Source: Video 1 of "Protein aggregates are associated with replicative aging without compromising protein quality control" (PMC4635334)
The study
The authors examine protein aggregation in unstressed budding yeast (S. cerevisiae) during replicative aging, that is, as a mother cell produces successive daughters. They ask how aggregates arise, how they are handled at division, and what they mean for protein quality control and lifespan.

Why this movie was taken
It is part of the basic description of aggregates in aging cells, using live imaging of an aged mother cell and its progeny. Hsp104, a protein disaggregase tagged with mCherry, is shown in green and marks protein aggregates as bright foci over a cytoplasmic background. Cdc10 tagged with GFP is shown in red and marks the mother-bud interface. The display colours are therefore swapped relative to the fluorophores. No stress or drug treatment is stated for this movie. Single panel; the printed clock runs from 0 to 255 min over 18 frames, consistent with the 15 min interval given in the text. No scale bar is visible and the scale is not stated.

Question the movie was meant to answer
What happens to Hsp104-marked aggregates over time in an aged cell, and where are they found when it divides?

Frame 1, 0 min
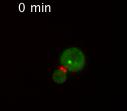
An aged yeast mother cell is partway through making another daughter, and it carries one protein aggregate that the bud lacks. Budding yeast divides asymmetrically: the mother keeps her own cell body and pushes growth into a bud through a narrow neck. The septin Cdc10 assembles with other septins into a collar there, which scaffolds cytokinesis and, from other work, helps restrict diffusion along the membranes between the two compartments. Hsp104 is a hexameric AAA+ ATPase that works with Hsp70 and Hsp40 to pull polypeptides out of aggregates. It is diffuse in the cytoplasm until it binds misfolded protein, so a focus reports a site where client protein has collected.

Here the bud is roughly half the mother's diameter, and Cdc10 spans the neck as a short bar with two brighter spots, probably the septin collar seen side-on, so septins still mark the boundary. The mother holds a single compact Hsp104 focus in the half of the cell facing the neck; the bud shows only dim, diffuse Hsp104. With no stress stated, this deposit probably arose during aging. The movie can now test whether it persists, dissolves or grows, and whether it stays with the mother at division.

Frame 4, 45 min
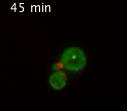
The mother finishes one division and starts the next while keeping her aggregate. The first daughter enlarged by 15 min as Cdc10 at the neck became dimmer and more diffuse. By 30 min a fresh Cdc10 patch sat on the mother's cortex beside the old site, with only a faint remnant by the daughter. Now a tiny new bud protrudes beyond that patch, so cytokinesis of the first daughter was probably complete by about 30 min. Budding next to the previous site fits the axial pattern of haploid yeast, in which landmarks left at the old division site recruit Cdc42 and then septins.

The single Hsp104 focus persisted, so disaggregation did not clear it, and neither the daughter nor the new bud shows one. It moved away from the neck to the edge of a dim, Hsp104-poor region, probably the vacuole, so being near the neck did not lead to inheritance. Whether tethering or slow, confined diffusion retained it remains open.

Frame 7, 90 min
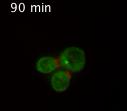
The mother has grown a second daughter and is probably completing cytokinesis, again keeping her aggregate. The bud enlarged fastest between 45 and 75 min, while Cdc10 formed a bright, compact collar at its neck. By 90 min growth had slowed and Cdc10 had become dim and broad, as expected if the collar has split and begun to disassemble; separate rings are not resolved.

The first daughter now gathers Cdc10 at her cortex facing the mother, probably preparing her own first bud. She is about an hour behind the mother's re-budding, consistent with the longer G1 of small newborn cells, which must first grow to Start.

The single Hsp104 focus drifted back toward the neck, beside an enlarging Hsp104-poor region that is probably the vacuole. It is therefore mobile rather than fixed in place, yet no focus appears in either daughter. Slow diffusion, crowding by the vacuole or attachment to a moving organelle could each explain this path.

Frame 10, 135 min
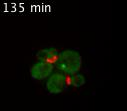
The colony enters another round of budding while the aggregate stays in the old mother. The first daughter has started her first bud: the Cdc10 she was gathering at 90 min condensed by 105 min, a small bud appeared beyond it by 120 min, and it has since enlarged behind a bright collar. This supports the earlier reading of that patch as a nascent bud site.

Between the mother and second daughter, the dim, broad Cdc10 gave way to a bright patch by 105 min, probably through new septin assembly after cytokinesis. By 120 min it had two parts with a tiny bud beside them, and now two dim lobes extend there. Mother and second daughter may both be budding, but overlap leaves parentage uncertain.

The mother's single Hsp104 focus has barely moved relative to her body, by about a tenth of her radius per 15 min, and no daughter or new bud shows one. Its peak is lower than at 120 min, but it is also broader and its summed signal has not fallen, so this is probably slight defocus and not disaggregation.

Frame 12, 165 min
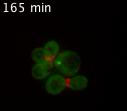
The two newest buds grow most of the way to daughter size, and their septin collars are probably starting to disassemble while the aggregate stays in the old mother. The paired lobes beside the mother and second daughter have become rounded buds. Cdc10 at their base was still a bright, two-part band at 150 min, then turned dim and broad by 165 min, as it did near the end of the earlier divisions. This fits two closely timed bud necks, though parentage is still unresolved. The first daughter's bud has also enlarged, but its Cdc10 remains compact and only somewhat dimmer, so that division is probably less advanced.

The mother's Hsp104 focus made its largest move so far between 150 and 165 min, about three quarters of her radius while her outline stayed nearly in place, and now lies in the cytoplasm between the probable vacuole and the cortex facing the new buds. A jump this large shows that the aggregate was not rigidly held at its earlier position, unless the cell rolled. The focus is still single; its lower, broader peak carries no less total signal, so it shows no sign of dissolving. Even this close to the budding side, no focus appears in any bud.

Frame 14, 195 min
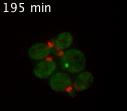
The colony has probably finished its three divisions and is repolarizing for another round, with the aggregate still in the old mother. By 180 min the broad Cdc10 band had given way to separate patches, one on the mother's cortex beside her neighbour and others around the smaller cells, which have moved apart. This supports several distinct necks, though their exact parentage stays unclear. One of the two newborns is already large and has a bright Cdc10 patch at its edge, probably its own first bud site; the other is about a third smaller at 180 min and has no clear patch of its own, as expected if small newborns need a longer G1.

The first daughter has a bright new Cdc10 patch, and by 195 min a faint, tiny bud seems to emerge beyond it. Only dim Cdc10 remains by her own daughter, as expected if the newborn is still in G1. Her division, which looked less advanced at 165 min, can have lagged the others by no more than about one 15 min interval, since she had placed this patch by 180 min.

The mother's single Hsp104 focus stays bright and has drifted modestly away from her new Cdc10 patch. No daughter has a focus, so retention has held through another likely division, without showing whether tethering or slow diffusion is responsible.

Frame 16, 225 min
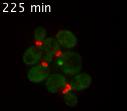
The colony is into its next round of budding, and the old mother's aggregate has moved along her edge toward her new septin site. The first daughter's faint protrusion is now a sizeable bud, which confirms the earlier reading. A neighbouring younger cell has put out another bud behind a Cdc10 bar, so that patch also marked a bud site. The second daughter's Cdc10 patch has brightened into a bar as well, with faint Hsp104 signal beyond it that is probably her bud. By 225 min Cdc10 beside the first daughter has lengthened into a two-part band. Part of it may be a new bud site on her own daughter, but the two cells are too close to tell.

The mother's Cdc10 patch has brightened, consistent with collar assembly. Faint Hsp104 signal beyond it may be her new bud, though it overlaps its neighbours. Her single focus was already close to the cortex at 210 min; since then it has moved about 0.4 of her radius, mostly along the edge toward the patch, and it looks broader, which could be growth or defocus. It lies just within her estimated outline and well short of the septin patch, so it probably remains in the mother, but her dim edge leaves its side of the neck less certain than before. The other cells and the clearly visible buds still have none.

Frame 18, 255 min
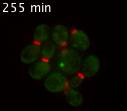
The old mother is probably finishing another division, and her aggregate stays behind. Her new bud is now clearly visible and nearly daughter-sized. Cdc10 at its neck turned dim and broad by 240 min and by 255 min lies in two faint patches, one toward each cell, consistent with a split septin collar. The first daughter's Cdc10 has dimmed in the same way beside her enlarged second bud. The second daughter and the neighbouring younger cell are less advanced: each has a visible bud behind a Cdc10 bar that is still bright and compact. The bright part of the earlier two-part band now sits apart, between the first daughter's own daughter and a tiny bud, so it was that cell's new bud site. The neighbour beside the mother's new bud gains a fresh Cdc10 patch at 255 min.

The Hsp104 focus lies inside the mother's outline and is compact again, with its total signal back near the 210 min level, so its broadening at 225 min was transient, probably defocus and not lasting growth. Across 255 min it moved but never visibly dissolved or entered a bud, and no progeny formed a visible focus. This supports mother-biased retention, though one cell cannot reveal the mechanism.

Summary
Budding yeast divides asymmetrically: the mother builds each daughter through a septin-marked neck and keeps her own cell body, along with some of its contents. Hsp104 gathers on aggregated protein, so its focus reports a deposit that chaperones have recognised.

At 0 min the mother has one focus and a half-grown bud without one. New Cdc10 sites near her previous necks appear at about 30, 105 and 180 min, suggesting a cycle of roughly 75 min, although the parentage of the 105–165 min buds is uncertain. At each neck that can be followed to division, Cdc10 is bright and compact during bud growth, then dims and broadens, consistent with collar splitting and disassembly around cytokinesis. Daughters also enter budding, the first by 120 min.

Throughout, the single focus shifts within the mother. It lies near her centre, beside the probable vacuole, until about 60 min, then from 90 min stays in the peripheral cytoplasm on the side where her neighbours and buds lie. Its largest move, about three quarters of her radius, comes between 150 and 165 min. It neither visibly dissolves nor enters progeny, and remains compact at 255 min.

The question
The movie answers this partly. In this aged cell, the aggregate persists as one mobile focus for 255 min and stays in the mother through two or three probable divisions, with another near completion. The frames at 0, 90, 165, 195 and 255 min show a focus in her and none in the progeny. At 165 min it lies on the budding side yet is not inherited; only around 225 min is its side of the neck less certain.

The movie cannot show how the aggregate arose, because it is present at the start, or whether tethering, slow diffusion or the neck retains it. In the study's other movie, of a cell lacking Hsp104 and Hsp42, many Ssa1 foci are seen in mother and buds alike, so the neck alone does not exclude every such focus. Work on heat-induced and huntingtin aggregates argued that slow diffusion alone is not enough for mother bias (PMC4117435), but those are different deposits. Fifteen-minute sampling could miss brief events, and one lineage cannot establish frequency or any effect on lifespan.

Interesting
1. From 90 min on, the focus sits in the cytoplasm across the cell from the darkest part of the Hsp104-poor region, which by then often covers about half of the mother's image. An enlarging vacuole may crowd the aggregate toward the budding side, where retention is tested most severely; attachment to the vacuole or another organelle remains possible. Confidence is low; fast three-dimensional tracking with vacuole and ER markers, plus tether mutants, would help.

2. Newborns differ in their delay before budding, and the larger ones seem quicker. The first daughter lags the mother's re-budding by about an hour, whereas the second, about 15% larger in area around separation, may bud almost with her at about 120 min. Of the two newborns at 180 min, the larger already has a Cdc10 patch and buds by 210 min; the other, a third smaller, gains a clear patch only at 255 min. Small size is known to extend G1, alongside a daughter-specific delay (PMC2756959). Confidence is moderate for the pattern and low for its cause, given few cells and uncertain parentage; bud-neck lineage tracing with size and Whi5 measurements would test it.

3. Diffuse Hsp104 falls to about half in both the mother and the first daughter, while the focus's summed signal shows no decline. Bleaching or display scaling alone should dim both, so Hsp104 may stay bound, or keep being recruited, at the deposit as the free pool falls. Defocus or vacuole enlargement could also dim the cytoplasm. Confidence is moderate for the difference and low for the cause; FRAP of the focus and bleaching controls would separate these.

